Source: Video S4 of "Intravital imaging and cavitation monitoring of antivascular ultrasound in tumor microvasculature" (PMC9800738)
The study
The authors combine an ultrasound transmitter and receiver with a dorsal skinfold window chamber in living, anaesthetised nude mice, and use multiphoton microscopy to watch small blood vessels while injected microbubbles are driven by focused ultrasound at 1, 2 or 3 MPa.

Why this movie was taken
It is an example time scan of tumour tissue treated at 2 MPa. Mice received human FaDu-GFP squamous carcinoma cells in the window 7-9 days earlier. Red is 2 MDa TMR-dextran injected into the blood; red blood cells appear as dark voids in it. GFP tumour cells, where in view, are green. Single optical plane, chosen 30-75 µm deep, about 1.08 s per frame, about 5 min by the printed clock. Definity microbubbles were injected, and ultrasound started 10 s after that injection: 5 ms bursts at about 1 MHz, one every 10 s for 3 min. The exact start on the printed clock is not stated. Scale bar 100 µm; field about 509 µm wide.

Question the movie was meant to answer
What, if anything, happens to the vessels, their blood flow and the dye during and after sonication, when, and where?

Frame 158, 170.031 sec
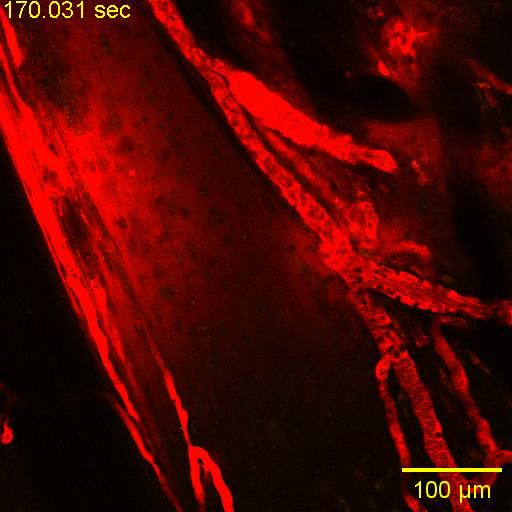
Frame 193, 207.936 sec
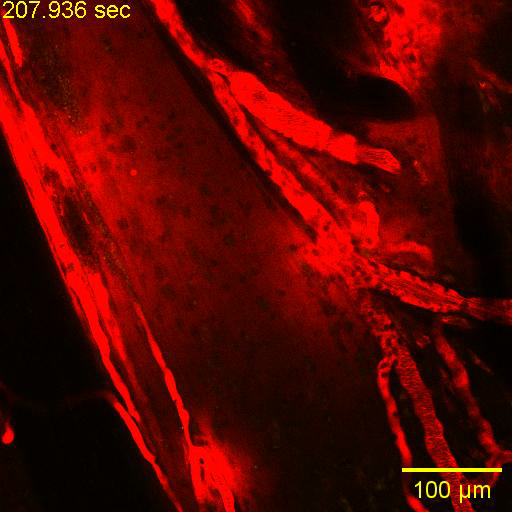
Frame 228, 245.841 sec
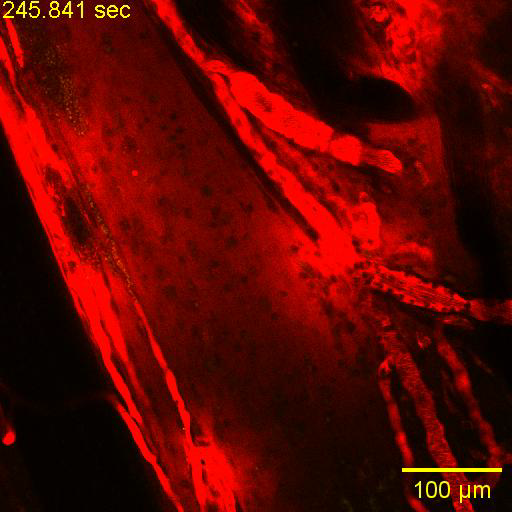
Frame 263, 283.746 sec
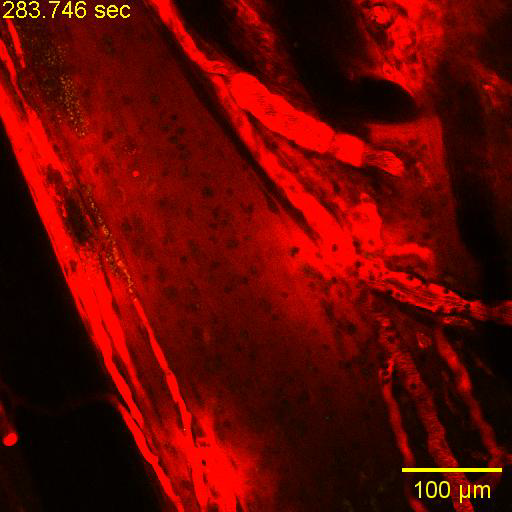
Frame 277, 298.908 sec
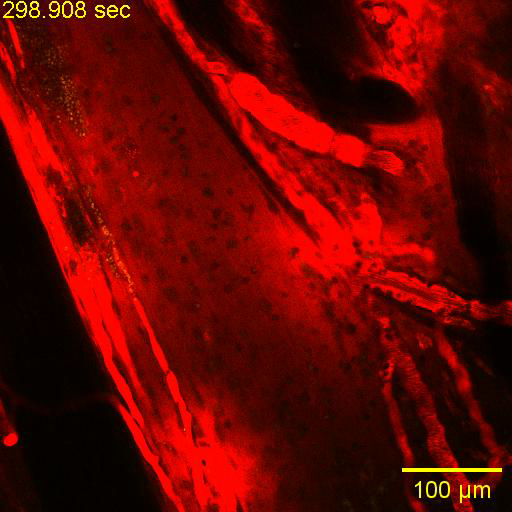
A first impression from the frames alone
Granules in the GFP detection channel trace a capillary segment that has lost its plasma. Frames: the capillary just below the cross-connection fades between about 120 and 160 s. Plasma later returns from the fork but stops at a nearly fixed tip by about 210-230 s. Bead-like granules, mixed with signal from the GFP detection channel, appear just beyond that tip. They follow the old vessel line and strengthen to 299 s, while the surrounding dextran does not brighten in parallel. The notes considered muscle or damaged cells generally; this alignment raises a second possibility. Inference: the granules may lie inside or on the wall of the plugged capillary, for example altered red cells, arrested leukocytes or platelets, or dying endothelium. Subsarcolemmal mitochondria or lipofuscin in the adjacent muscle fibre remain possible. A minutes-scale optical sign of irreversibly plugged capillary would be useful, since no label was added for it.

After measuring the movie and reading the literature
Glowing specks grow where blood stopped or leaked
In one movie, after ultrasound-driven bubbles broke small vessels, bead-like specks slowly lit up along one blocked capillary and also in a nearby patch of leaked dye and cells; what they are and whether repeated laser scanning made them is untested.

The tests that would settle cause and identity, a laser-off control, a red-cell label and a z-stack, do not exist in these files, so what follows separates what is seen from what is inferred.

When microbubbles rupture the capillaries at the left of this field, dye bursts out at 14 s and again near 93-95 s, leaving dark, mottled, plasma-excluding material. The first reader saw bead-like granules along one emptied capillary and suggested a sign of irreversible plugging.

The granules are real. Of 45 along the line, 39 lie in or within 2 pixels of an early vessel, and 43 brighten steadily. They are about 3 µm wide and 5 µm apart and end where returning plasma stops. They become detectable near 160 s and grow to the end, while uninjured tissue stays flat. They are not dye bleed-through: stagnant dye carries almost no green. They are unlike GFP cells, gaining red and green equally.

But an equally dense patch of 43 granules appears in the first rupture zone, slightly earlier, and 36 of those are more than 8 pixels from any early vessel. The dark clot also gains green weakly. The granules therefore mark two injured places in this movie, not plugged capillaries specifically. Irreversibility cannot be judged in five minutes.

My inference, a little under even odds, is that trapped and spilled red cells become autofluorescent, probably helped by repeated scanning. The nearest paper opened shows scan-induced fluorescent spots growing cumulatively, from about 60-110 scans in cryosections; here detection is at about 110-150. The paper's scheme shows a baseline time scan before the bubbles, so fixed cells may already have been scanned without effect, if the plane was the same.

Evidence against is substantial. None of five other movies shows it, though their backgrounds are brighter. The red-cell clot in Video S8 dims with its field. Granules do not match individual dark voids better than shifted controls. Sites injured 80 s apart brighten nearly together. Damaged muscle or vessel-wall cells remain possible; a focus shift is less likely, since nearby pattern is stable.

The paper reports rupture, leakage and clot, not granules, and Figures 1-4 do not show them. This is a real, probably ordinary by-product of injury and imaging. Imaging an identical lesion only at the start and at 5 minutes would test the laser; a TER119 label would test red cells.

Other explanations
1. Clot or blood-cell chemistry without the laser (oxidised haemoglobin, platelets, leukocytes): about 20%. For: injury sites only. Against: S8 clot negative; about 88 beads 5 µm apart are unlike leukocytes. Not separable from the laser here.
2. Damaged local cells (muscle mitochondria, lipofuscin, endothelium, pericytes): about 25%. For: rows run along the fibre/vessel direction; PMC4208781 finds such spots in many tissues; void test did not favour red cells. Against: uninjured strip stays flat, and the upper patch is bounded by the leak zone.
3. Existing granules moved into focus: about 7%. For: 4-5 px drift, no z-stack. Against: nearby matrix pattern stays correlated 0.86-0.95 with the end from frame 170 while granules rise from about a fifth to full.
4. Dextran bleed-through, GFP debris or compression: about 3%. Against: saturated or stagnant dextran has green about 6; R/G differs from GFP; 85 of 88 peaks rise monotonically.

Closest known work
PMC4208781 (passages opened) is nearest. Same: repeated multiphoton scanning makes endogenous fluorescence grow cumulatively, as spots increasing in number and size in cryosections and as a gradual local rise in living mouse cortex; it cites earlier increases in irradiated blood cells. Different: label-free, about 52 mW, no ultrasound or bleeding, and the irradiated box or tissue layer responds. Left as new: only the restriction, in one movie, to an arrested capillary and a rupture zone.
PMC5509677 (title and opening only): near-infrared autofluorescence from plaque haemorrhage and haem breakdown; different band and chronic disease.
PMC10945333 (keyword search inside the paper): microbubbles in chick membrane; no match for autofluorescence, granules, plug or photodamage.
PMC10887035 (title and opening only): multiphoton imaging of ultrasound extravasation in tumours.
No direct haemoglobin-photoproduct paper was found.

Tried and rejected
Dextran bleed-through; GFP debris (R/G about 1 versus 0.20-0.25); whole-field green gain (5.35 to 5.06); jump-driven appearance (jumps at 14-16, 38 and 93-95 s, before most growth). A fixed-position trace gave a false late onset (230-238 s) because of drift; tracked matching gives detection near 120-160 s.
Measurements against my reading: S8 clot falls in green with its field; granule points were not significantly darker in red than axial-shift controls in most windows, and by frames 124-136 upper points were brighter than controls (-0.72 versus -2.55); the dark clot is weakly brightening; the two sites did not brighten in order of injury by 80 s; about 17 of 45 line peaks fall outside 5 px of the right-hand axis.

